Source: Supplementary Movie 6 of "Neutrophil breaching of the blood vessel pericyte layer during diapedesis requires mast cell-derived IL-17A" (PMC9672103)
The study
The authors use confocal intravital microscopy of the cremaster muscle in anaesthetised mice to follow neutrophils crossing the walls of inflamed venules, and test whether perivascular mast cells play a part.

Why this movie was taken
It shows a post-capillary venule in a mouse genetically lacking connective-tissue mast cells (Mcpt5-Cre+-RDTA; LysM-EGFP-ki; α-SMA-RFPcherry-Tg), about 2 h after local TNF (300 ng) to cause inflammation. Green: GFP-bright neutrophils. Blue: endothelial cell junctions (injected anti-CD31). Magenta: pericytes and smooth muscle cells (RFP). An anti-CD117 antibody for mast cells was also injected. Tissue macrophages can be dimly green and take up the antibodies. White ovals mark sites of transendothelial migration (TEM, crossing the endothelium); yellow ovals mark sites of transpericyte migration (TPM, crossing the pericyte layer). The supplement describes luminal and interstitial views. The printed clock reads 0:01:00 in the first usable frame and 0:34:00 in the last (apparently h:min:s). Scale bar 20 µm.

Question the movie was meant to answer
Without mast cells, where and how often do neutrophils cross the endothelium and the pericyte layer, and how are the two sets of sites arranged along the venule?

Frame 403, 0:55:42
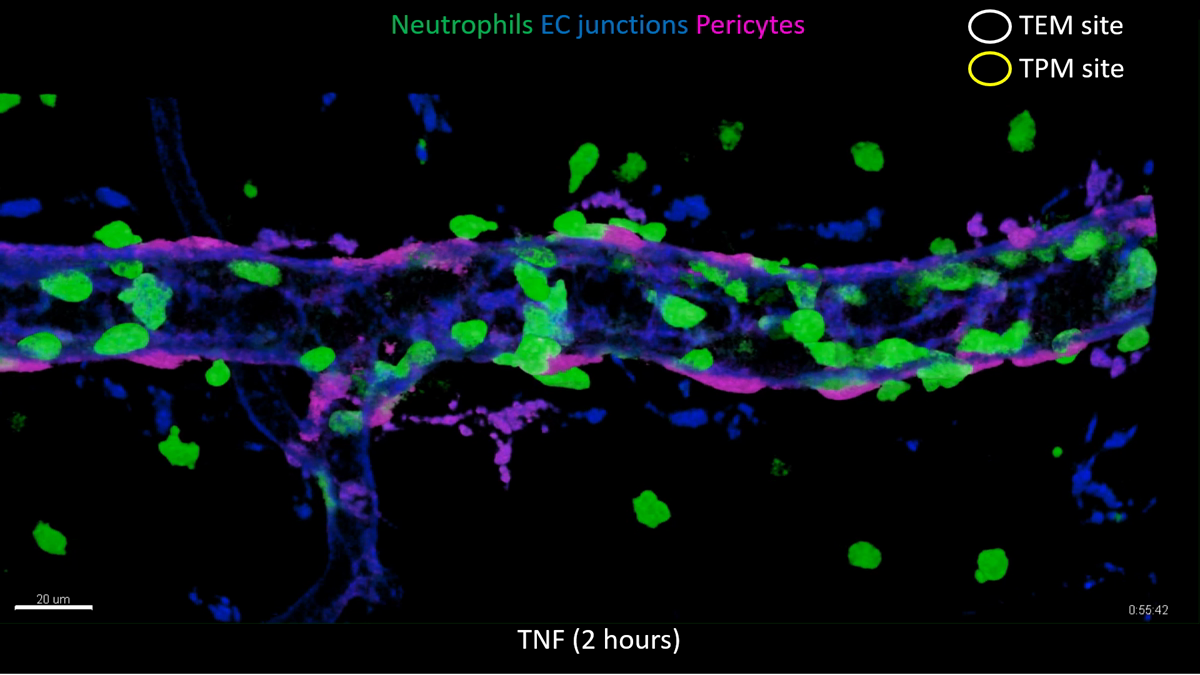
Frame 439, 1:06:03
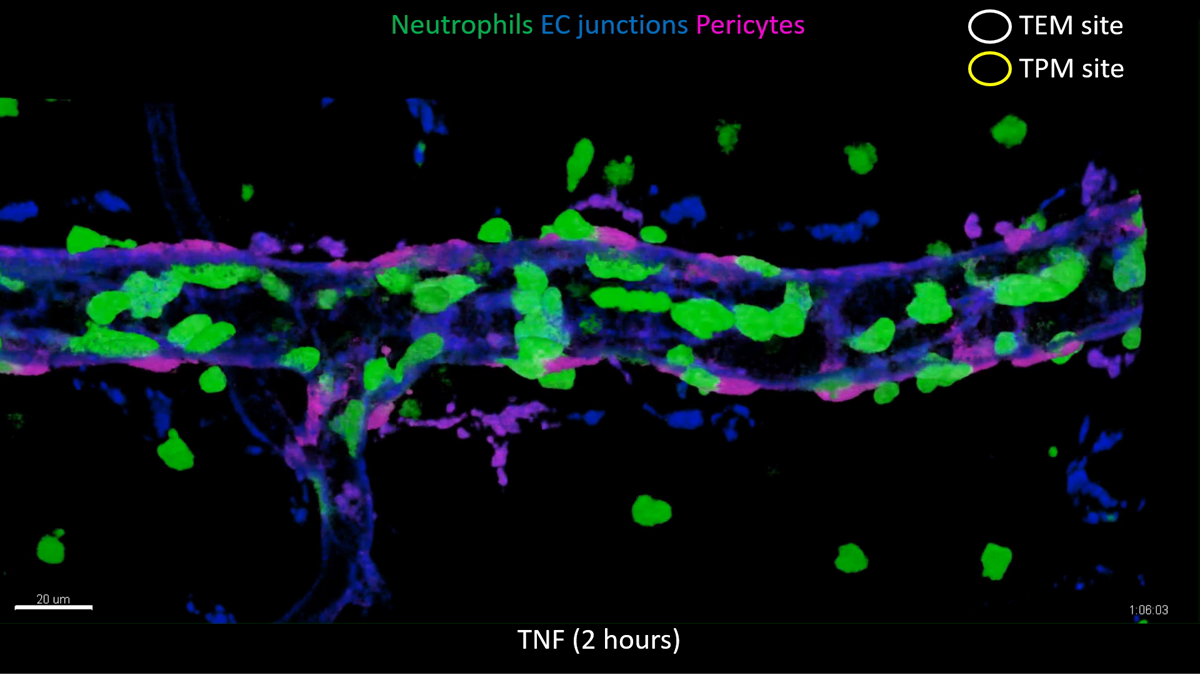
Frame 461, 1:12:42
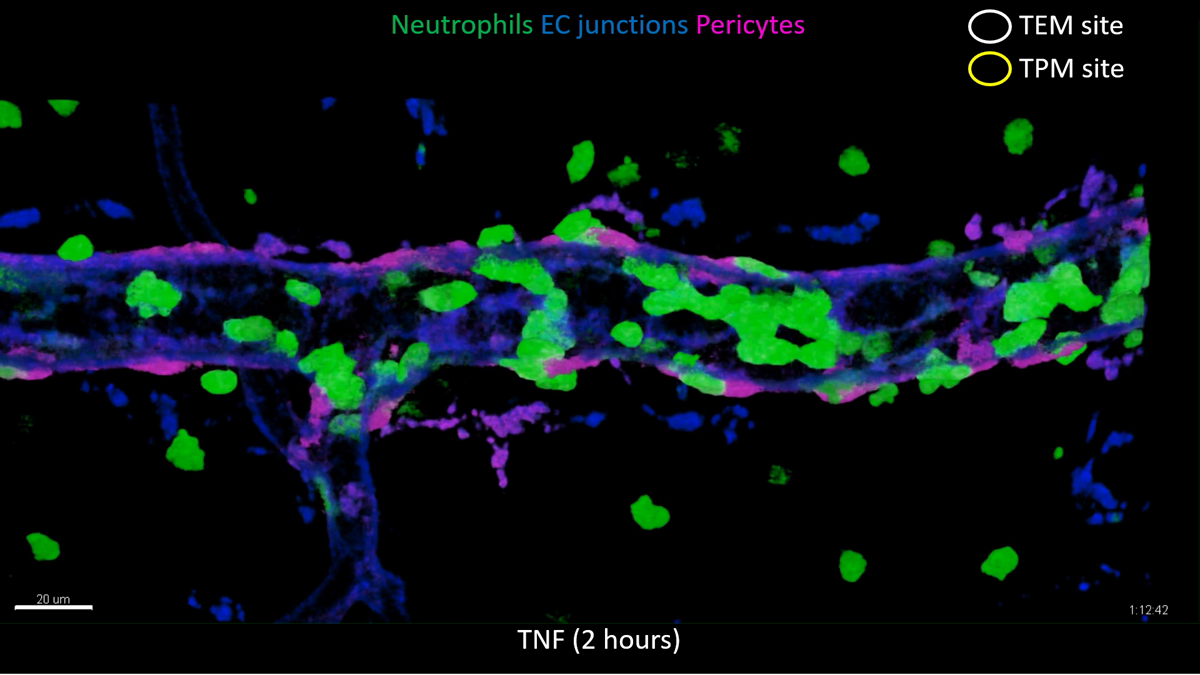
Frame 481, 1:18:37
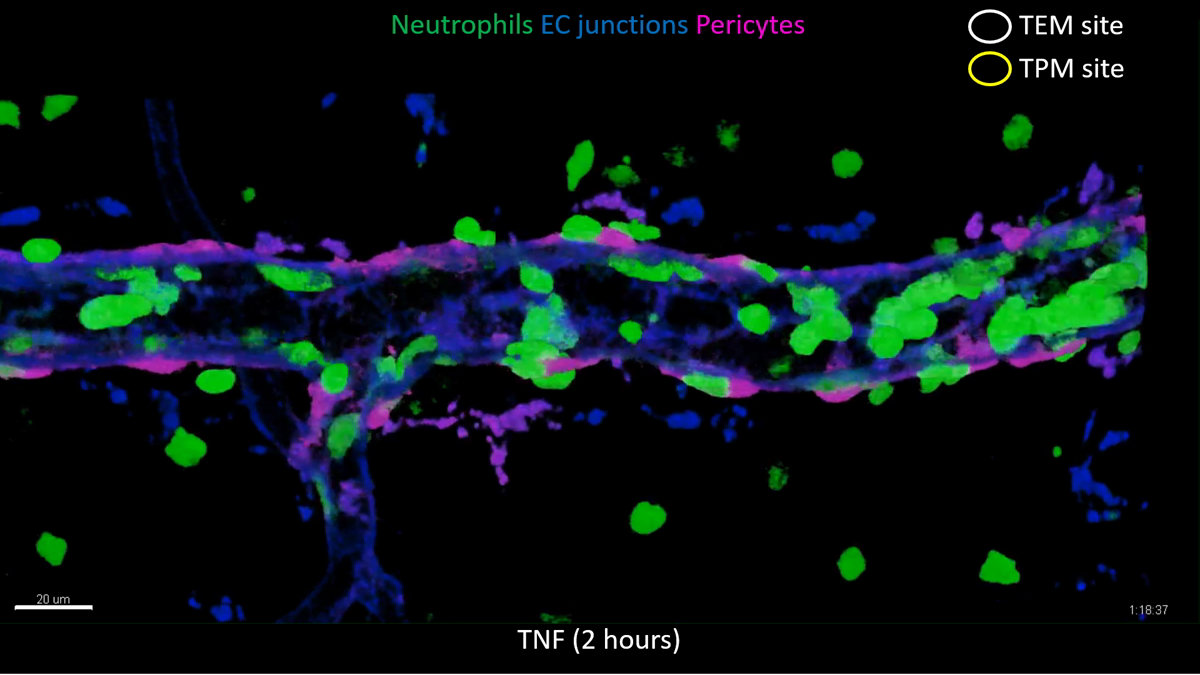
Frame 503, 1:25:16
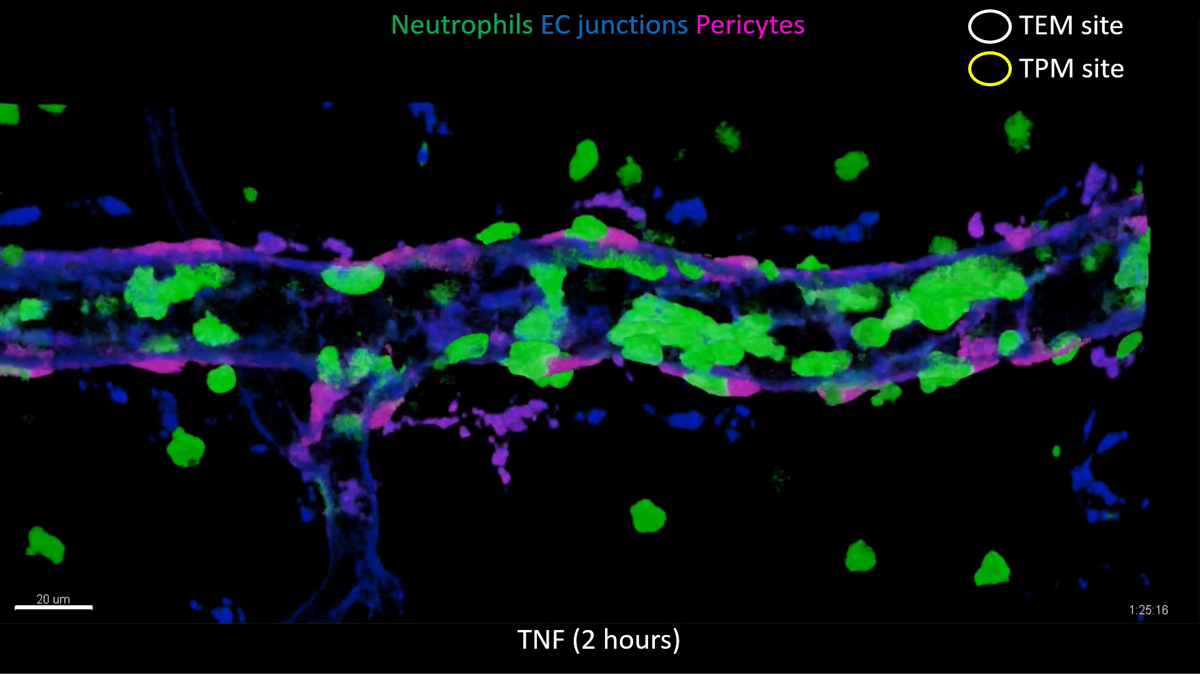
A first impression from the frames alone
Neutrophils accumulate on the outer face of the pericytes without a matching rise in the tissue: release from the wall may be a third slow step. Seen: from about 0:50, GFP bodies accumulate at neighbouring pericyte edges along the branch-side wall and most remain to 1:54. The cell at the pre-branch gap, next to a marked TPM site, stays from about 0:08 to the end. Over the same period the widely spaced tissue neutrophils are nearly the same cells in nearly the same places. Only one probable release was noted, near 0:08. Known: breaching is usually scored as TEM followed by TPM. Inference: passing the pericyte gap and leaving the outer wall may be separate steps, with the second nearly closed here. Possible causes are retained uropods, basement-membrane adhesion or a missing interstitial cue. Loss of mast cells is one candidate, but this movie has no control. Exit into unimaged depth could hide departures.

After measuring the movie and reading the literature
Escaped white cells linger on the vessel's outside
In one small inflamed vein of a mouse lacking mast cells, six of eight spots where neutrophils sat outside one wall stayed occupied to the end of filming, but similar lingering is seen in one vein with mast cells, and slow release from the vessel wall is already described.

Once a neutrophil has squeezed between pericytes, does it go straight into tissue or linger outside the vessel? The decisive tests, 3D tracking of single cells and a matched littermate, cannot be run on these rendered movies. What follows is site occupancy in one vessel.

Lingering is real on the branch-side wall. After removing repeated frames and registering, green signal just outside that wall rises from 427 in the first 10 minutes to 2274 by 30-40 minutes and 2520 at the end. Accumulation is thus mostly earlier than the stated 0:50. Six of eight distinct columns last to the end; two are transient. The pre-branch-gap cell stays about 104 minutes. Of occupied positions, 85% are occupied 40 minutes later.

The claim fails for the whole vessel. On the opposite wall signal peaks at 50-60 minutes then more than halves, and 36% of positions persist 40 minutes, although two constant columns beyond 230 um were left out of that figure. One body slides to the image edge at about 85 minutes and others vanish, so departure out of view is possible.

Tissue bodies stay near 10-12, and 983 of 1060 have a body within 8 um 20 minutes later. This does not prove closed release. Movie 4, where cells visibly leave the wall, also has a flat tissue count (about 5), and some static bodies may be macrophages.

Is mast-cell loss responsible? In Movie 4, with mast cells, one of two walls is about as persistent (79% at 40 minutes), the other is not (41%). That persistent wall is densely filled, which raises the figure by itself. Its tissue bodies move more (234 of 439 matched after 20 minutes), which favours a release defect without mast cells, but one unmatched field cannot establish it. Movie 7, deficient, shows one isolated cell staying on the pericyte surface from about 0:51 to 1:25. Movies 1, 2 and 8 were not measured.

The source paper partly reports this: the Movie 7 legend says the cell 'undergoes TPM but remains stationary on the pericyte surface'. Fig. 2 plots fewer crossings and fewer distant cells, not outer-wall dwell. Its Supplementary Information was not opened. The separate step is in print: a GPR84 study in the same preparation treats final detachment as a stage beyond pericyte breaching and shows retained pericyte attachment.

Best reading, about 55%: patchy, slow release at particular sites. Seen: long occupancy of sites. Untested: the mechanism, the role of mast cells, and whether each site holds one cell that has fully crossed.

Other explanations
1. Incomplete TPM: bodies still partly in the pericyte gap, as the authors' longer sub-endothelial time would predict (Fig. 2d). For: green-magenta overlap at several sites, few TPM events (Fig. 2e). Against: the 57 um body projects clearly outside the wall. About 0.4 for some sites; can coexist with the best explanation.
2. Loss of mast cells closes a release step. For: tissue bodies in Movie 4 are less stationary (0.53, 234 of 439, versus 0.93 at 20 min) and tracked cells leave there. Against: 1 of 2 Movie 4 walls is as persistent. One unmatched field each, with different thresholds, band and crop. About 0.12.
3. Departures out of depth or field. For: the left-going cell, and opposite-wall bodies that vanish with no gain in tissue. About 0.4 on the opposite wall; about 0.1 for the persistent branch-side columns.
4. One cell replaces another at a hotspot. Not excluded at 140-150 um or in the Movie 4 cluster; unlikely at 57 um, where one separate body is seen throughout.
5. The static tissue bodies are partly resident macrophages and so a poor measure of entry. Likely for dim ones; 9-11 brighter large bodies are also about constant.

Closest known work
Nearest that I opened: PMC13694715 (passages; EMBO Rep 2026). Same TNF cremaster and Lyz2-EGFP/Acta2-RFP imaging; treats final detachment from the venular wall as a stage after pericyte breaching; GPR84 loss gives protracted attachment, including retained pericyte attachment. Differs in cause (GPR84) and resolves tails that are not resolved here.
PMC9672103 (source, opened): one stationary post-TPM cell in the Movie 7 legend.
Not opened, abstract openings only: PMC10431918 (CD31 signalling and uropod detachment, CD31 deficiency blocks leukocytes at the outer wall), PMC6456621 (exit hotspots), PMC3448630 (pericyte gaps).
Left as new: only the uneven dwell between the two walls of one vessel, in one MC-deficient and one MC-sufficient movie. A separate release step is not new.

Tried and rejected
Onset at 0:50: rejected, most of the branch-side rise precedes 0:40. Wall-wide retention: rejected, the opposite wall falls by more than half after 50-60 min. Flat tissue count as proof that release is closed: rejected, Movie 4 is flat too. Mast-cell loss as necessary: not supported (Movie 4, 1 of 2 walls). Drift: sampled shifts of at most about 6 px, corrected. Fading: median green of detected pixels 158 early, 173-178 later, so no fading, though modest brightening could add to the early rise. Repeated frames removed. Positive control: the same occupancy measure finds turnover on the opposite wall (0.36 at 40 min) and Movie 4 lower wall (0.41), so high persistence is not forced. Weakness: Movie 4 used a slightly different band (0.8-7 um) and green threshold, and densely filled walls raise persistence by themselves (Movie 4 upper 32% of bins occupied, main branch side 9%).

